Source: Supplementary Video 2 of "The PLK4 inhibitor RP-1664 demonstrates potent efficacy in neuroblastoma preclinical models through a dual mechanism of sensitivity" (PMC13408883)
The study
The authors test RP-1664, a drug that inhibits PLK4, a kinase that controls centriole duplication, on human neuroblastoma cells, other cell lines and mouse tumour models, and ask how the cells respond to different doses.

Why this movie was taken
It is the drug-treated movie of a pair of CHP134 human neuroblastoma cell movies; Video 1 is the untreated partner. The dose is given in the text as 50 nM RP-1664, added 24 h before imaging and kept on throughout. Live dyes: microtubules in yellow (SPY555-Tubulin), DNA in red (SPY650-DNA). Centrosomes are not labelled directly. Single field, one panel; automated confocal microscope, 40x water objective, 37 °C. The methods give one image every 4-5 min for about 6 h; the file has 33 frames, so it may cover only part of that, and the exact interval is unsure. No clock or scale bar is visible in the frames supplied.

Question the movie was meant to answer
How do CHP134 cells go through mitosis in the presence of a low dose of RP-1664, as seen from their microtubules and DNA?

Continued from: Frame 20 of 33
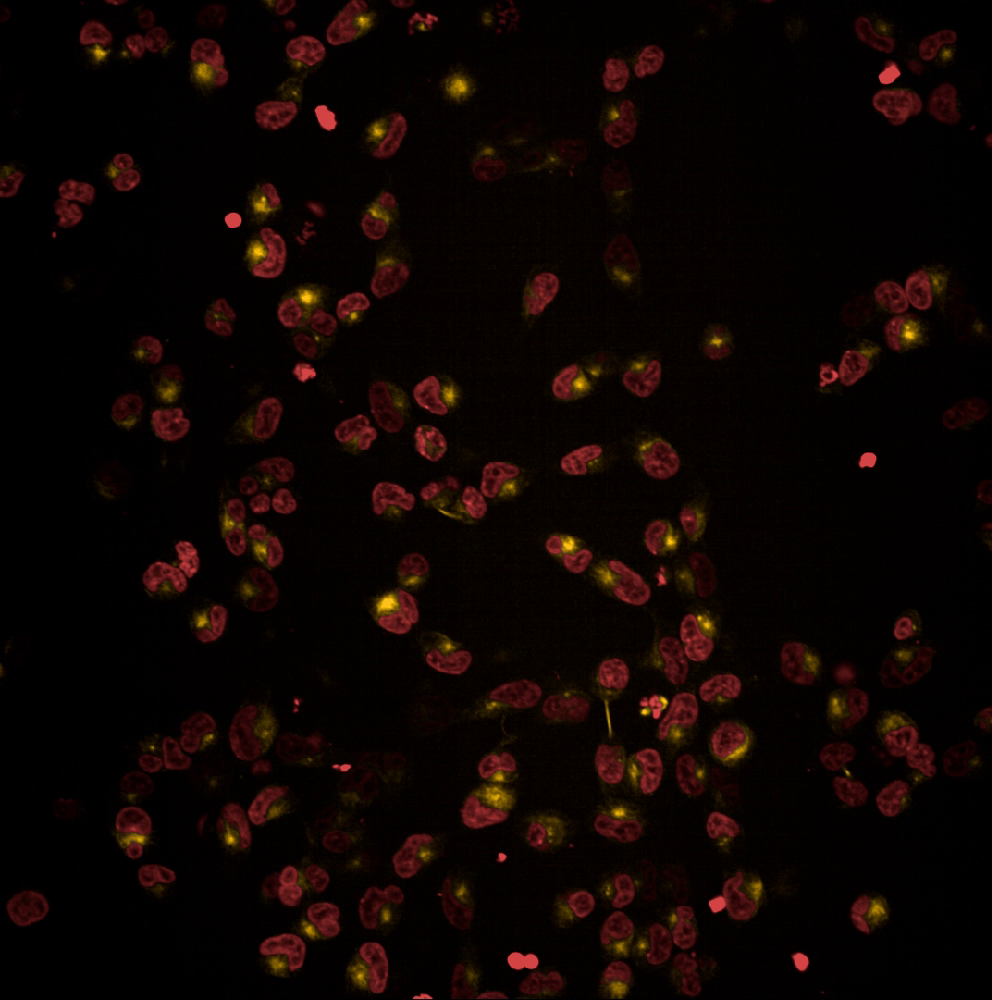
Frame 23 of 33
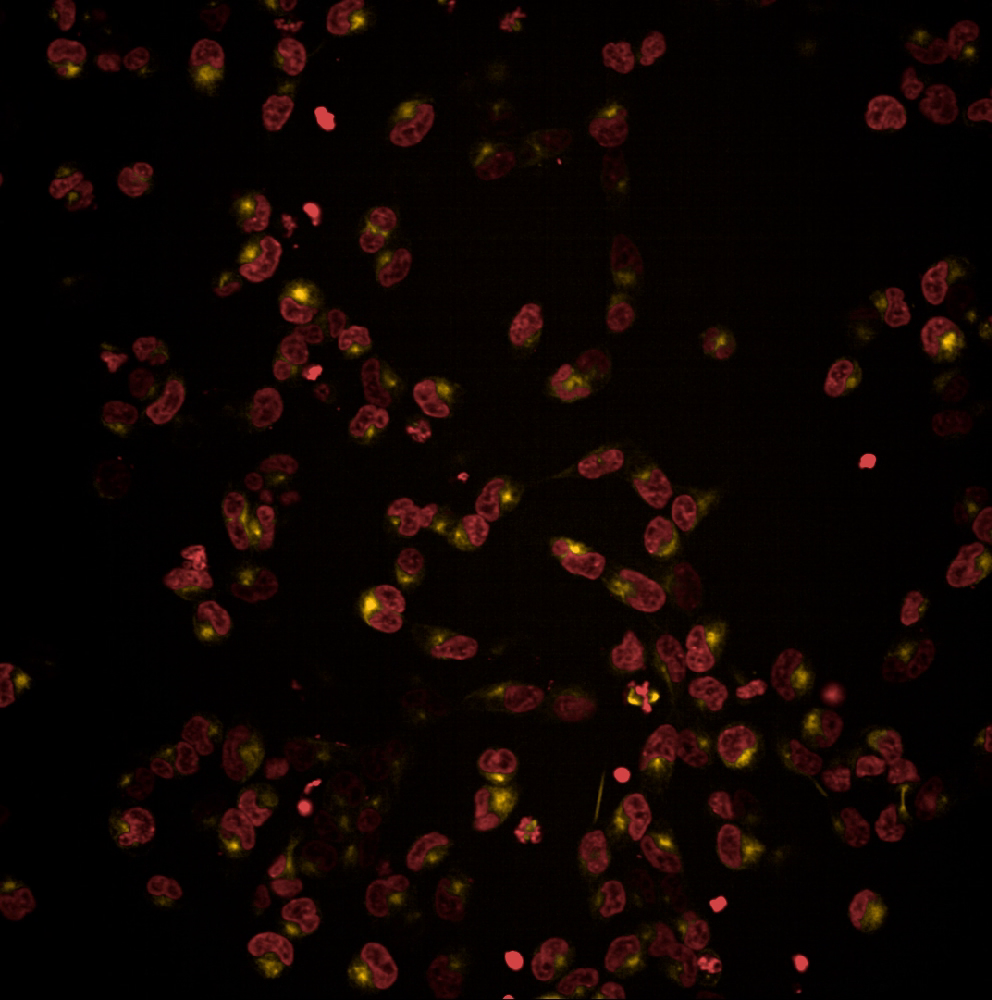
The cell lower right of centre is still in mitosis, so the clusters at frame 20 were probably plate arms between competing poles, not the early anaphase I offered as an alternative. Its chromosomes became a ragged mass with less tubulin in plane, then spread again into a branched figure between about three tubulin foci. This changing appearance fits poles moving or the spindle rotating, while unstable kinetochore attachments may be sustaining the checkpoint. Its neighbour to the right, last seen as a bipolar plate, has come back as one compact DNA set beside a microtubule bundle, so it has probably divided with the partner set out of plane.

Entry continues in a cell near the bottom centre. Its chromatin condensed beside separate tubulin foci, scattered by the next frame, then gathered into a rosette around tubulin. The fast gathering suggests prompt microtubule capture, but its pole number is unclear.

Mid-field, the curved bundle has gone and tubulin is now focused beside the small nuclei, consistent with midzone disassembly and a return to interphase arrays. The straight bundle now points from the lower sister cell without visibly reaching the upper one, suggesting that abscission cut the bridge, or that part of it shifted out of plane.

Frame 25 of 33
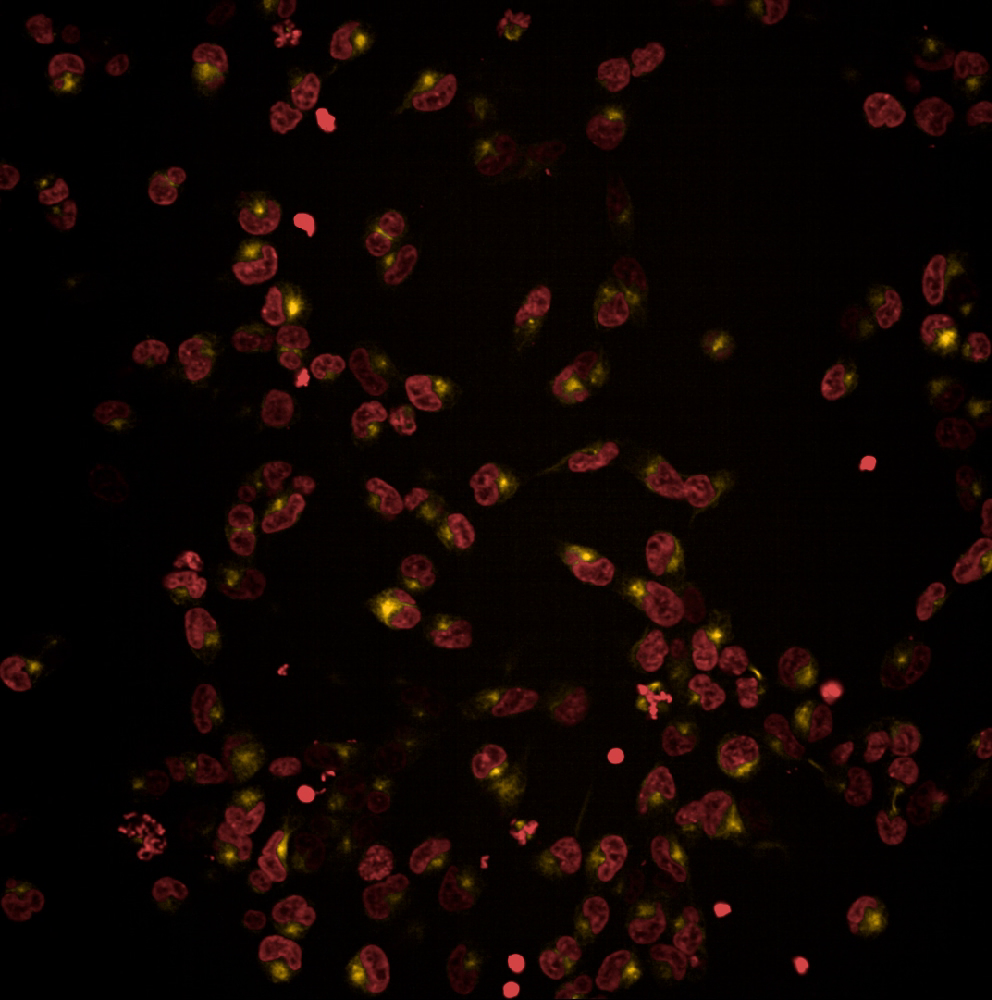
Entry into mitosis is continuing late in the movie. In the lower left, a cell with a large nucleus and a small satellite nucleus around one tubulin array condensed the chromatin of both together, then lost its smooth nuclear outline, leaving separate chromosomes spread widely. Little tubulin is visible among them, so its spindle is probably still assembling or lies out of plane. Below and to its right, a granular nucleus has come into plane; it could be in prophase, or a daughter still decondensing. Near the top edge, two further cells hold condensed chromosomes.

Right of the branched spindle, the earlier bipolar plate is now accounted for: two similar daughter nuclei lie side by side, joined by a curved microtubule bundle, so this cell divided two ways.

The bottom-centre cell's rosette has drawn into a compact, roughly three-armed mass with tubulin foci between the arms. This favours more than two poles, though it could be a tilted view of a bipolar plate. The cell lower right of centre keeps its branched chromosomes between several foci without separating them, so its competing poles have not resolved and its checkpoint is probably still active. The sisters' straight bundle is fading, through disassembly or focus drift.

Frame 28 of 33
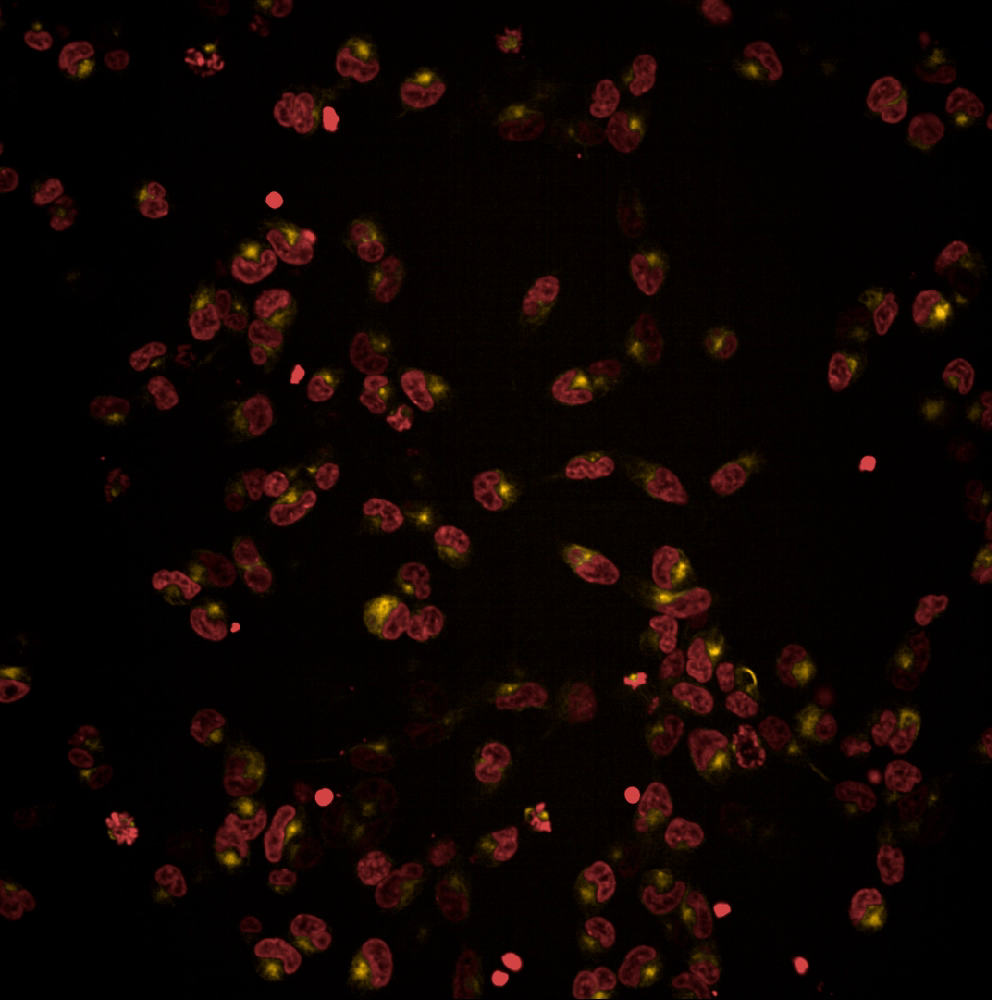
The cell lower right of centre has probably entered anaphase at last. It showed about four tubulin foci between chromosome arms in frame 27, the strongest multipolar view so far. Now a small compact chromosome set, capped by one tubulin focus, lies apart from a fainter DNA piece, with thin microtubules running between them as in a midzone. Only these sets are in plane, so their number is unknown. This came about 11 frames after its nuclear outline was lost, roughly 45-55 min at the stated interval, so competing poles delayed but did not prevent separation.

Entry and chromosome capture are still quick elsewhere. The lower-left cell drew its widely scattered chromosomes around a tubulin core within a frame and now holds them as a rosette, so its spindle was assembling, as suggested. Near the top left, an interphase cell with a perinuclear array condensed its chromatin and now has separate chromosomes arched around a single visible tubulin focus. Another at the lower right has condensed chromatin lining its nuclear outline and has lost its dense array, consistent with late prophase.

The bottom-centre cell still has chromosome clumps between foci, with no clear separation. The granular nucleus near the lower-left cell remains intact, weakening its prophase reading.

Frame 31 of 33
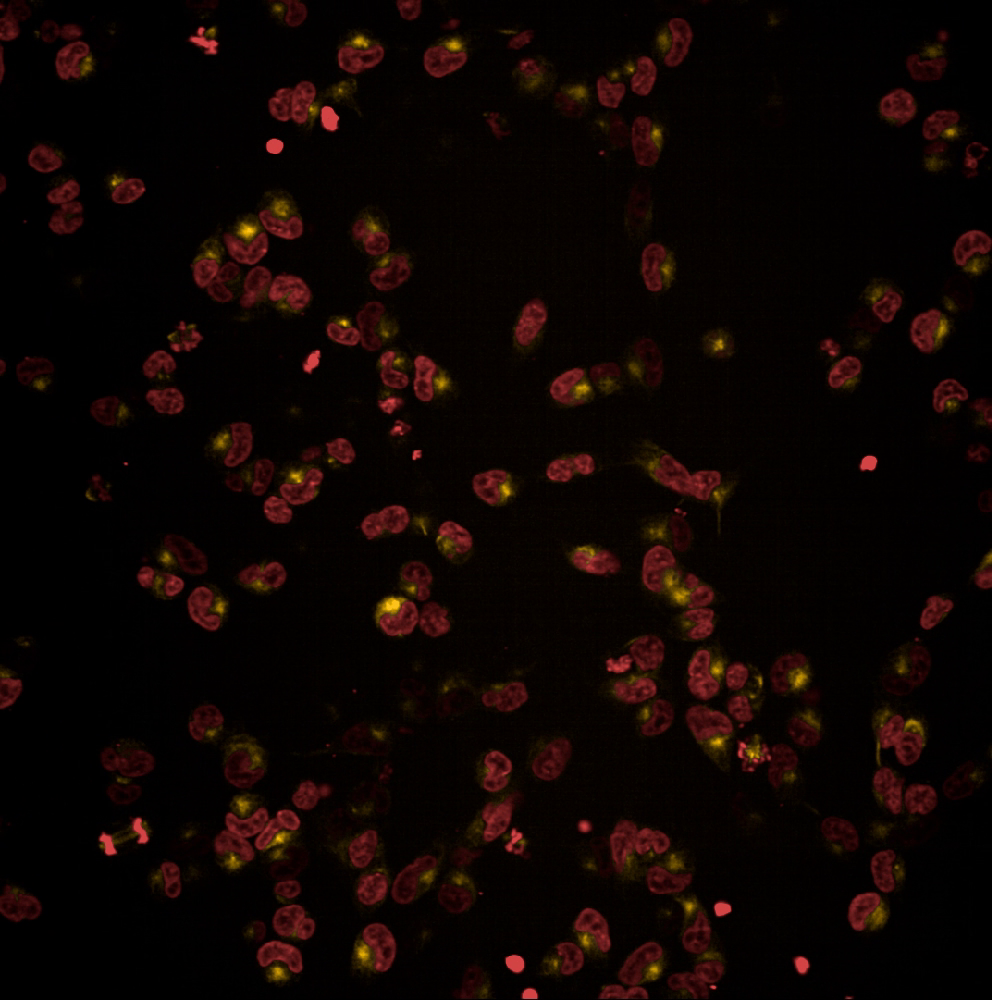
Mitotic timing differs between cells. The lower-left cell has divided its chromosomes along one axis: its rosette became a ring with tubulin at opposite edges, probably early anaphase seen obliquely, then split into two compact sets with microtubules between them. It took about six frames from scattered chromosomes to separated sets, roughly half an hour at the stated interval, so at this dose some cells still build an apparently bipolar spindle and satisfy the checkpoint promptly.

The cell lower right of centre took about twice as long to reach its probable anaphase. Its compact chromosome set stayed small, with faint microtubules trailing from it toward a dim second DNA piece in frame 30, and has now dimmed as if starting to decondense. That supports mitotic exit, although the other sets are out of plane. The bottom-centre cell left the plane and returned with a branched, unseparated chromosome mass, probably held between competing poles.

The late-prophase cell at the lower right released its chromosomes, then gathered them around several tubulin foci. Near the top left, the newer mitotic cell ringed its chromosomes around a tubulin core and now shows a band with tubulin on one side. Left of mid-field, small dense DNA fragments with specks of tubulin have come into view beside a lumpy nucleus, perhaps a dying cell.

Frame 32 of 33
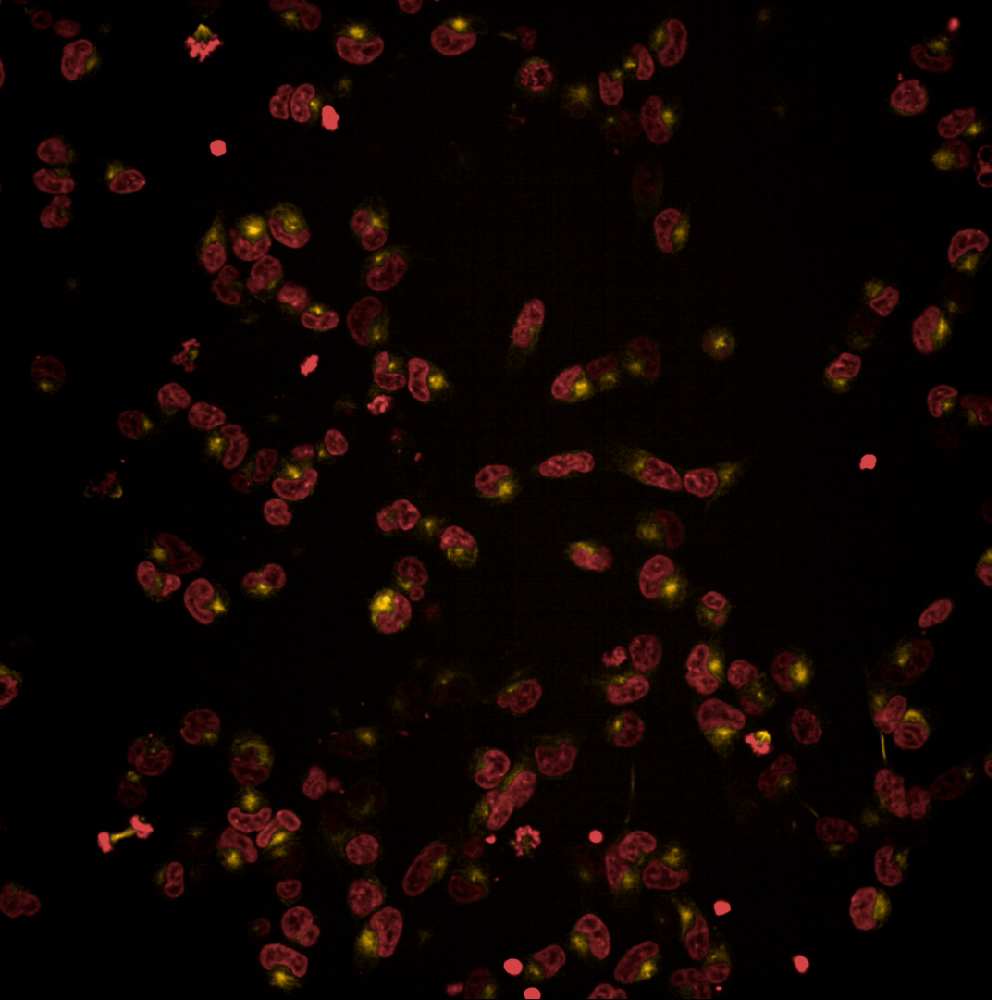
The lower-left cell has moved from anaphase to telophase: the two microtubule bundles between its chromosome sets merged into one thin, dense bridge while the sets stayed apart. An ingressing cleavage furrow probably gathered the midzone, much as in the left-edge cell earlier. This supports a bipolar division, although whether the daughters have equal chromosome numbers cannot be judged.

Other cells are still shaping their spindles. The late entrant at the lower right has pulled its rosette into a compact, curved mass with dense tubulin on one side, suggesting either poles drawing together or a spindle seen at a tilt. The bottom-centre cell went the other way: its branched mass opened into a ragged ring around weak tubulin, so its chromosomes remain unseparated and its spindle unsettled, or rotating.

Entry continues too, with a cell near the top now in probable prophase, its chromatin granular and thread-like and its dense tubulin array no longer evident, though it also came into sharper focus.

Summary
PLK4 limits each centriole to one duplication per cycle, which keeps the spindle two-poled. After 24 h in 50 nM RP-1664, CHP134 cells still entered mitosis throughout the movie, and several arranged their chromosomes around more than two tubulin foci. Centrosomes are unlabelled, so extra centrosomes from partial PLK4 inhibition are a probable cause, not a seen one.

Times assume 4-5 min per frame. The left-edge cell, with two opposite tubulin foci at the start, divided in two by frame 7 (24-30 min). By frame 10 (36-45 min), two mid-field cells had separated chromosomes into about three masses. One ended with three small nuclei by frame 16 (60-75 min). The cell lower right of centre lost its nuclear outline by frame 17 (64-80 min), held branched chromosomes between about three or four foci, and probably entered anaphase at frame 28, 44-55 min later, with part of the figure out of plane. The lower-left cell went from scattered chromosomes (frame 25) to a two-way anaphase (frame 31) in about half an hour, then telophase at frame 32 (124-155 min).

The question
At this dose CHP134 cells go through mitosis by several routes. Some build spindles with several apparent poles and enter three-way anaphase (frames 9-10), leaving multiple small nuclei (frames 16-18). Others divide in two through apparently bipolar spindles (for example frames 2-3, 7, 13, 17-25 and 31-32). One kept branched chromosomes for many frames before probably separating them (frames 20-28). At least one interphase cell shrank and died instead (frames 14-21, probable). The drug therefore does not simply block mitosis.

The movie answers partly. It shows the microtubule and DNA figures well, but single-plane focus drift hides several outcomes. In the shorter untreated Video 1, four divisions that could be followed all split two ways, which points to the drug, but the numbers are too small to give a rate. Without a centrosome marker it cannot show why poles multiply.

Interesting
1. Cells at the same dose divided differently: two clearly split three ways, while about six split in two. They may differ in centrosome number, for example in how many cycles they have spent in drug, or in pole-clustering capacity. Confidence is moderate for the split and low for the cause, because a third set could lie out of plane. Imaging labelled centrin and pericentrin in 3D, with and without KIFC1/HSET inhibition, would test this.

2. Multipolar cells had different timing: the mid-field pair reached three-way anaphase about 5-7 frames after losing the nuclear outline, close to two cells timed in Video 1 (5-6 frames), while the cell lower right of centre took about 11. Extra poles alone therefore need not delay anaphase; pole geometry may determine how quickly kinetochores become stably attached. Confidence is moderate for the difference and low for the cause. Tracking Mad1 or Mad2 at kinetochores, and adding an MPS1 inhibitor, would show whether the checkpoint holds the slow cells.

3. The straight microtubule bundle near the centre (frames 17-20) joins the two daughters of the cell that divided at frames 2-3, so it is probably an intercellular bridge persisting for about 17 frames (68-85 min). Similar bridges last over 10 frames in Video 1, so slow abscission is probably normal for CHP134. Confidence is moderate; other thin bundles could be neurite-like processes. A membrane dye with CEP55 or MKLP1 would separate these.

